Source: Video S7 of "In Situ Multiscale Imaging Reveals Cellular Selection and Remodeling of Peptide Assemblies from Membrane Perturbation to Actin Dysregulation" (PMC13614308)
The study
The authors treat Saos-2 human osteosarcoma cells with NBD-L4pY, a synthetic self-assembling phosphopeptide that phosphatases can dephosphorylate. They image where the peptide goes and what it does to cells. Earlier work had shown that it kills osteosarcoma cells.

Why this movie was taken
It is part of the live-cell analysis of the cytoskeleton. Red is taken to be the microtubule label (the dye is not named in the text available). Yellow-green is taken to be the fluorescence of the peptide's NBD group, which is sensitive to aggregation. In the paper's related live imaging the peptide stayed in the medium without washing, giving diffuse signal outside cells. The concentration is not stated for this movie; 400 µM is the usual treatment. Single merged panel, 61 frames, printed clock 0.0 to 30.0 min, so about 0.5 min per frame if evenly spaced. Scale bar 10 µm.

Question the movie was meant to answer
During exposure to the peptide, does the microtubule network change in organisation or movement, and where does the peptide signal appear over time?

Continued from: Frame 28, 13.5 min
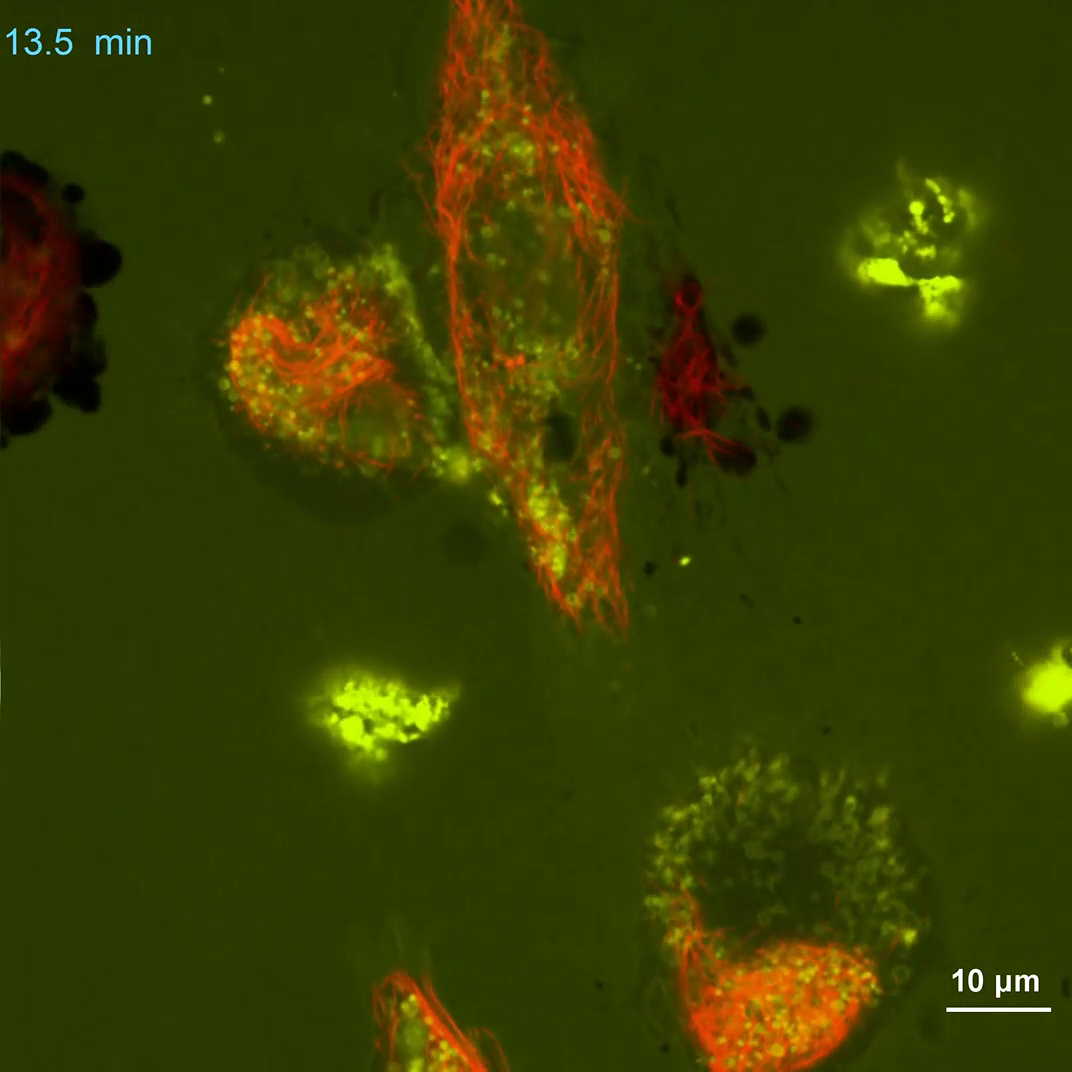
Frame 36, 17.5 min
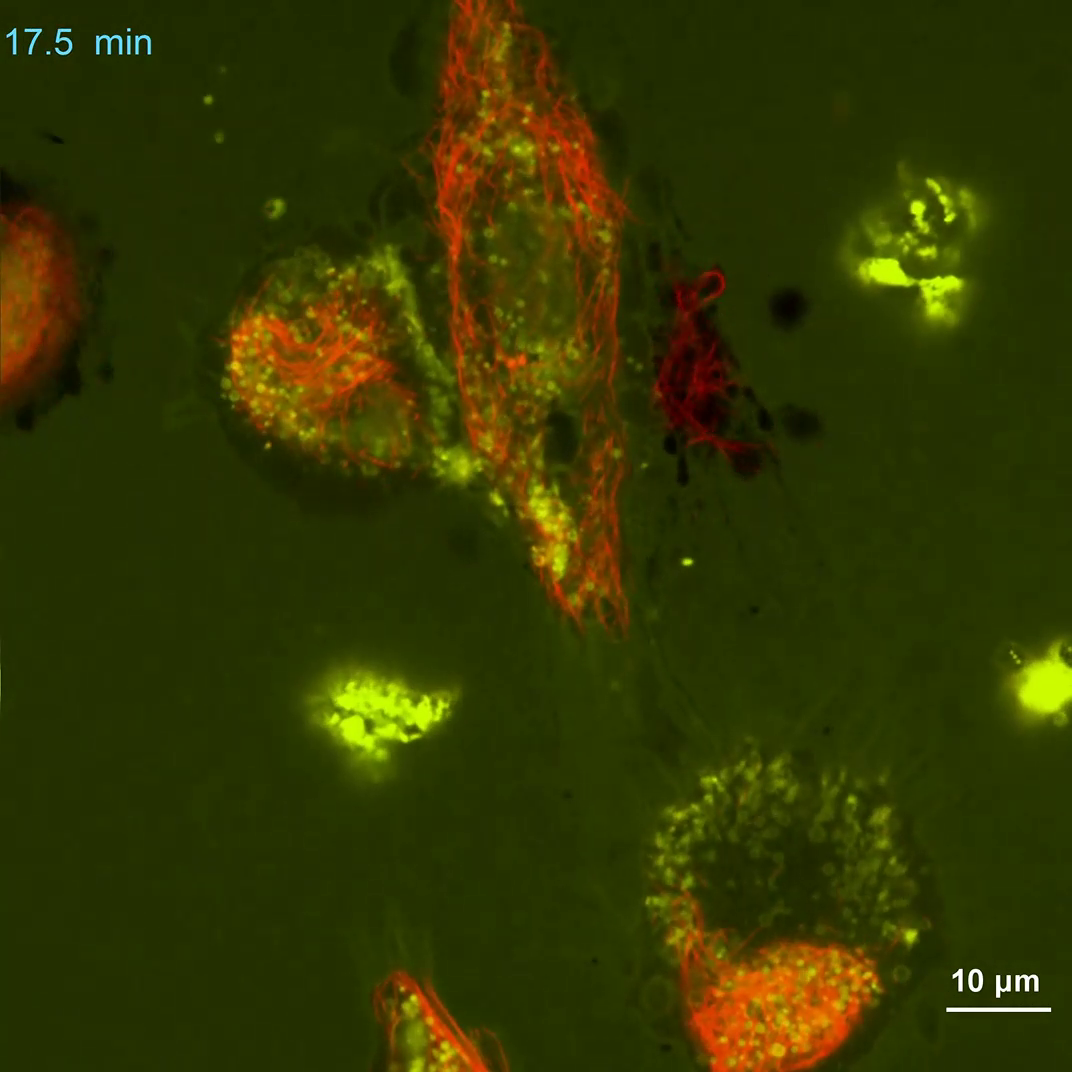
The cell at the edge of the field now goes through the sequence the others showed earlier, blebbing first and then losing its barrier. NBD rises through its body gradually from about 13.5 to 14 min, well before the blebs lighten, and roughly matches the medium by 17.5 min. Its blebs enlarge and merge, still dark at 16 to 17 min, and most shrink or fade by 17.5 min. Peptide may show first in the body because membranes there bind it. The body also becomes smoother and its filaments blur, through disorganisation or a shift in height as the cell rounds up.

The cells that leaked earlier have become almost static. Individual bundles in the elongated cell and curls in the neighbour keep their shapes for four minutes, unlike normally dynamic microtubules. Loss of GTP and ATP could explain this, as could a stabilising microtubule dye. In the rounded cell, the worm-like NBD structures look rounder and more ring-like, perhaps swollen or fragmented organelles. The medium dims by about 15% while fixed peptide specks do not, so peptide is being depleted or focus is nearing the substrate.

The ragged fragment, still dark to NBD, bends a microtubule bundle into a loop at its tip by 17 min. Sealed material therefore still remodels while leaky cells do not.

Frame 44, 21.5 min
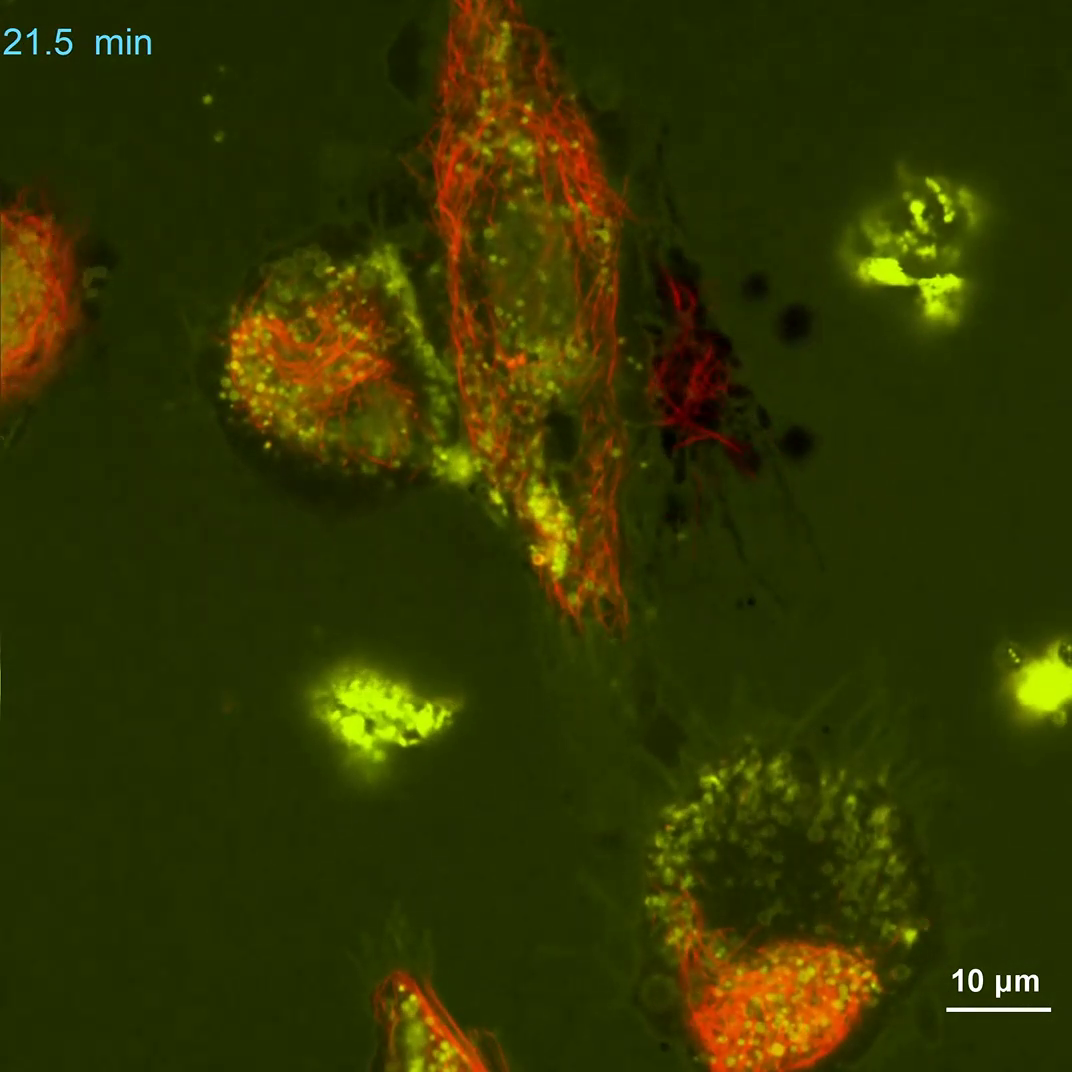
The cell at the edge of the field has joined the leaky cells, and its microtubules have survived the loss of its barrier. Its remaining blebs shrink or fade to the brightness of the medium, mostly by 20 min, as expected if they fill with peptide or collapse, while NBD in its body climbs above the medium. Curved filaments are distinct again at its margin by 21.5 min, so the blurring noted at 17.5 min was probably more a change in height or focus than lasting disorganisation.

The other leaky cells stay nearly frozen: the neighbour's curls, the elongated cell's bundles and the rounded cell's stranded NBD structures hold their places. Thin fibres around the rounded cell stand out increasingly with faint NBD, whereas those around the fragment remain dark. Peptide probably lines or fills fibres only where the membrane leaks, although a focus shift toward the substrate makes both sets clearer.

The fragment still excludes NBD and still remodels. Its microtubule loop tightens, then is lost by 21 min, through straightening, breakage or leaving focus. Meanwhile a thin microtubule-labelled strand becomes distinct below its body from about 18.5 min and is at least 4 µm long by 21.5 min, so microtubules may be extending into a process there, unless the strand is only coming into focus.

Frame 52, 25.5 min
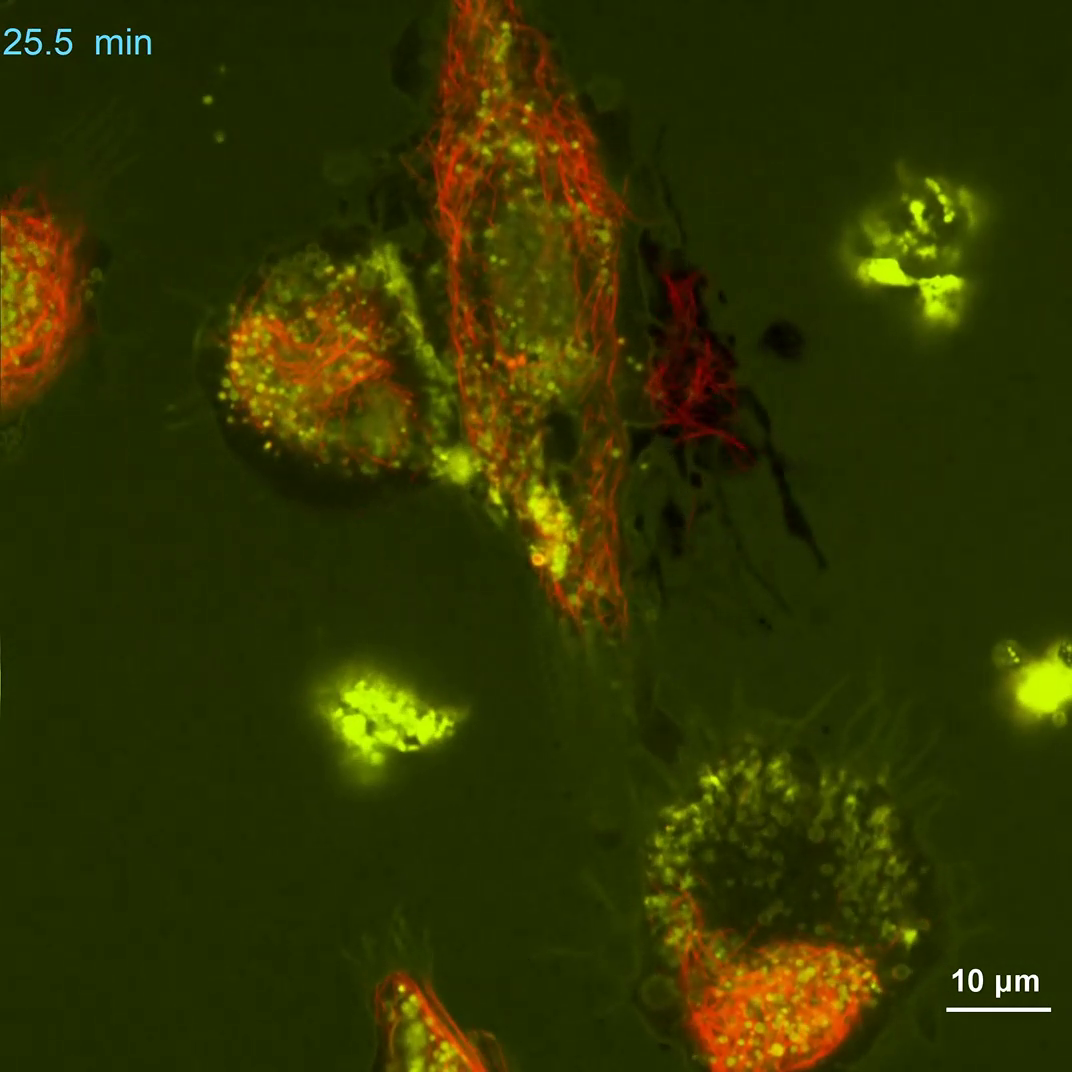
The fragment remains the only clearly active structure, and its shape changes again while it still excludes NBD. Its round dark bodies, probably detached or tethered blebs, dwindle from three to one, by retraction, drift or loss of focus. From about 24 min, one of its thin processes becomes a thick, beaded strand roughly 15 µm long, with no visible microtubules inside. Cytoplasm or membrane may be flowing into a retraction fibre that then swells. A slow focus shift toward the substrate could exaggerate this, because fibres elsewhere also sharpen, but most of them stay thin.

The cell at the edge of the field now loads peptide as the others did after leaking: its smooth NBD haze gives way to puncta and small rings across the body, while its curved microtubules persist. This supports leakage preceding internal deposition, although better focus may add to the detail. The other leaky cells' bundles, curls and stranded NBD structures scarcely move, consistent with a lasting arrest of active remodelling.

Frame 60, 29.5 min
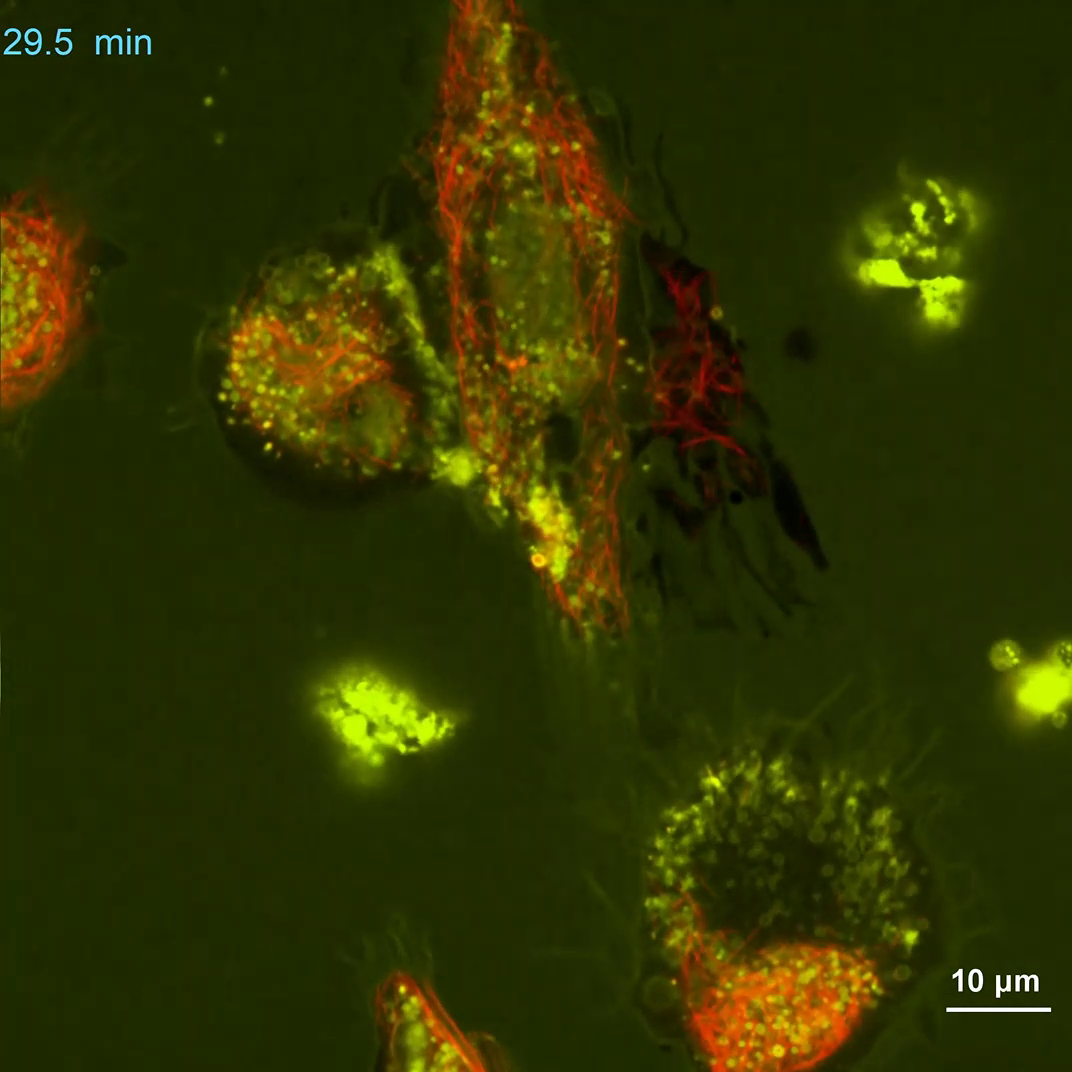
The fragment keeps remodelling with its barrier intact, while the leaky cells stay arrested. Over these four minutes its beaded strand redistributes its contents: the part nearer the fragment thins, and the outer half swells from about 27 min into a spindle roughly 10 µm long. Faint specks of microtubule label appear inside it by 29 min, so the strand, earlier without visible microtubules, may now hold some tubulin or short polymer. Pressure-driven flow of cytoplasm into a tethered process would fit. The fragment's microtubules also open from a dense tangle into a looser mesh, with faint label reaching into small lobes at its lower end. Continued drift of focus toward the substrate could contribute to both changes.

A small NBD ring appears at the fragment's margin from about 28 min, yet its interior stays dark, suggesting a peptide-coated vesicle docking outside rather than leakage. In the leaky cells, bundles, curls and NBD-loaded organelles hardly move, so their microtubules outlast peptide entry as a largely static scaffold.

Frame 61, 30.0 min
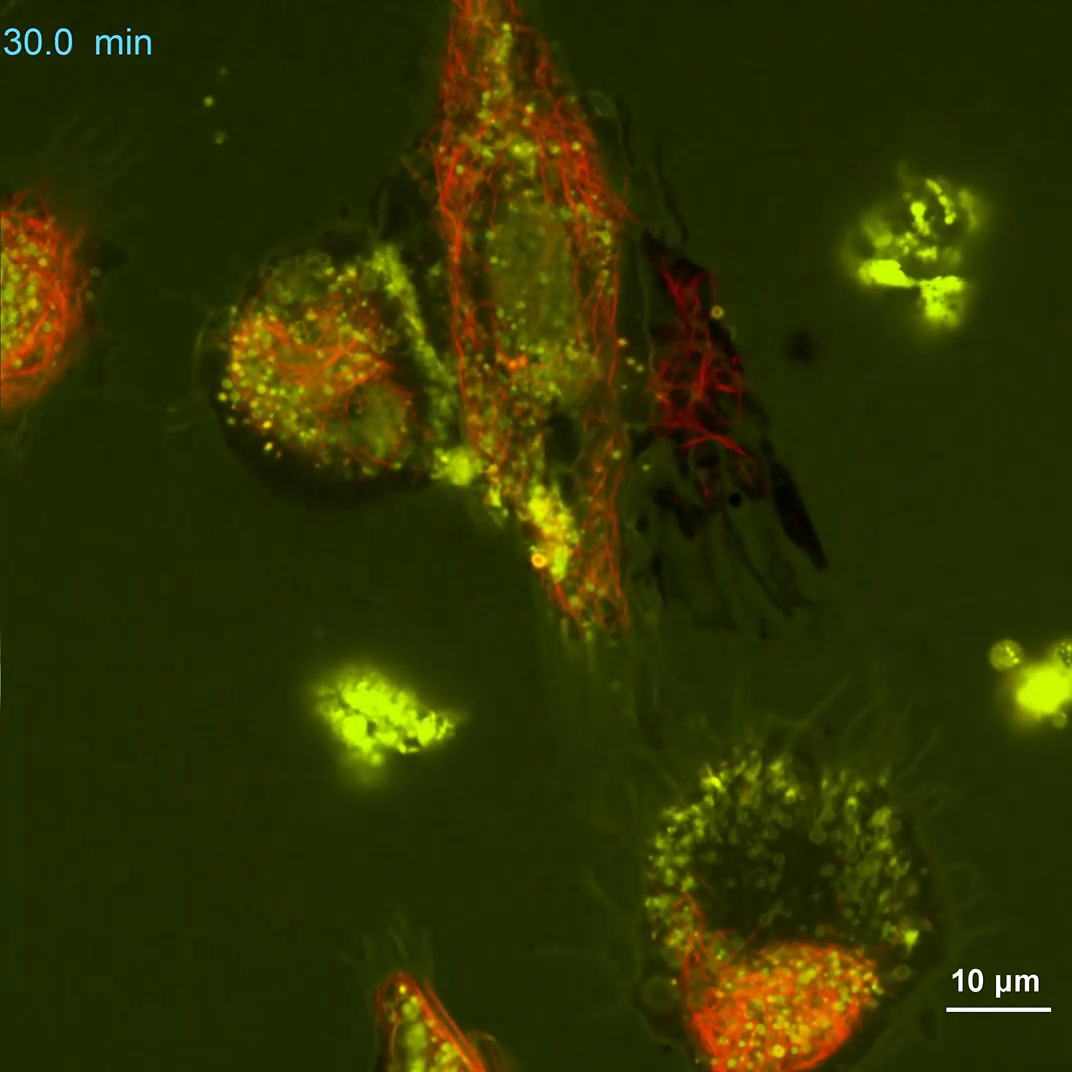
The system does not visibly change in this last half minute. The leaky cells keep their bundles, curls and NBD-loaded organelles in place, while the fragment still excludes NBD and holds its open mesh and swollen spindle. The faint microtubule label inside the spindle persists, as does the NBD ring at the fragment's margin, so neither was a one-frame flicker. The ring has still not led to any filling of the interior, which fits a vesicle attached outside.

The movie therefore ends with microtubules reorganised and largely immobile rather than dissolved. Array collapse began before obvious leakage in the neighbour, but in the rounded cell it coincided with the first diffuse NBD rise, and the elongated cell leaked with its long bundles intact, so collapse is not required for barrier loss. Both may follow from damage to the membrane and cortex, though that is a guess. Without untreated cells here, the peptide's contribution cannot be separated from effects of dye or illumination.

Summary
Microtubules normally turn over within minutes, held in place by cortex and organelles. At 0.0 min these Saos-2 cells have dense networks and largely exclude the peptide. By 3.0 min NBD spots appear inside four cells, including one seen only as a tip, probably in membrane compartments. Between 4 and 6.5 min the cells bleb, and the arrays of the neighbour and rounded cell buckle and withdraw in bulk, plausibly through cortical contraction. Diffuse NBD rises from about 5.5 min, nears or reaches the level of the medium by 8.0 min in the elongated cell, neighbour and rounded cell's compact array, and then exceeds it, suggesting a leaky plasma membrane followed by internal binding. NBD accumulates on granules and rings, clear by 13.5 min. The cell at the edge of the field follows later: blebs by about 12 min, NBD rise from about 13.5 min, and internal puncta by 25.5 min. Leaky cells keep bundles and curls almost fixed to 30.0 min, probably because the lost cytosol and nucleotides stop active remodelling. One microtubule-containing fragment still excludes peptide and keeps changing shape.

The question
The movie answers this partly. Organisation changes clearly: arrays collapse in two cells (0.0 versus 6.5 min), while the elongated cell's long bundles survive, then loosen and fray (13.5 min). Large movements end early, and positions barely change from 13.5 to 30.0 min in the cells that leaked first. Half-minute sampling cannot measure the growth and shrinkage of single microtubules. NBD goes from medium to intracellular puncta (by 3.0 min), then diffuse filling (5.5 to 9.5 min), then widespread puncta and rings (from 8.5 min, multiplying most by 11 min). It does not obviously trace microtubules. Without untreated cells, the movie cannot show that the peptide caused these changes, or whether it acts on tubulin directly.

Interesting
The rounded cell's array moves about 15 µm by 6.5 min and about 20 µm by 7.5 min, while NBD-labelled compartments stay behind. The network may have lost its links to organelles and cortex. I am confident of the separation, but not of its cause. A related peptide triggers calcium influx and contraction in Saos-2 cells (PMC13067268), so calcium, actin and organelle markers, with myosin inhibition, would test contraction.

Microtubules outlast peptide entry by 20 min or more in the cells that leaked first, whereas that related peptide caused loss of tubulin fluorescence within minutes (PMC13067268). Stabilisation by peptide, dye or crosslinking could explain the difference; one common dye, SiR-tubulin, carries docetaxel (PMC5762308), though the dye here is unknown. Persistence is clear, the mechanism is not. Compare EB comets, genetically tagged tubulin and cold or nocodazole challenge, with detergent-permeabilised controls.

The fragment stays dark inside and remodels through 30.0 min beside leaking cells. It may have less surface phosphatase or peptide binding, or reseal better. Exclusion is clear, but this is one fragment, and its possible connection to a cell outside the focal plane is unknown. Another movie of this study (Video S5) also has a cell that remains largely dark to NBD at 30 min beside filled neighbours. Phosphatase staining, a membrane-impermeant dye, volume imaging and phosphatase inhibition would help.

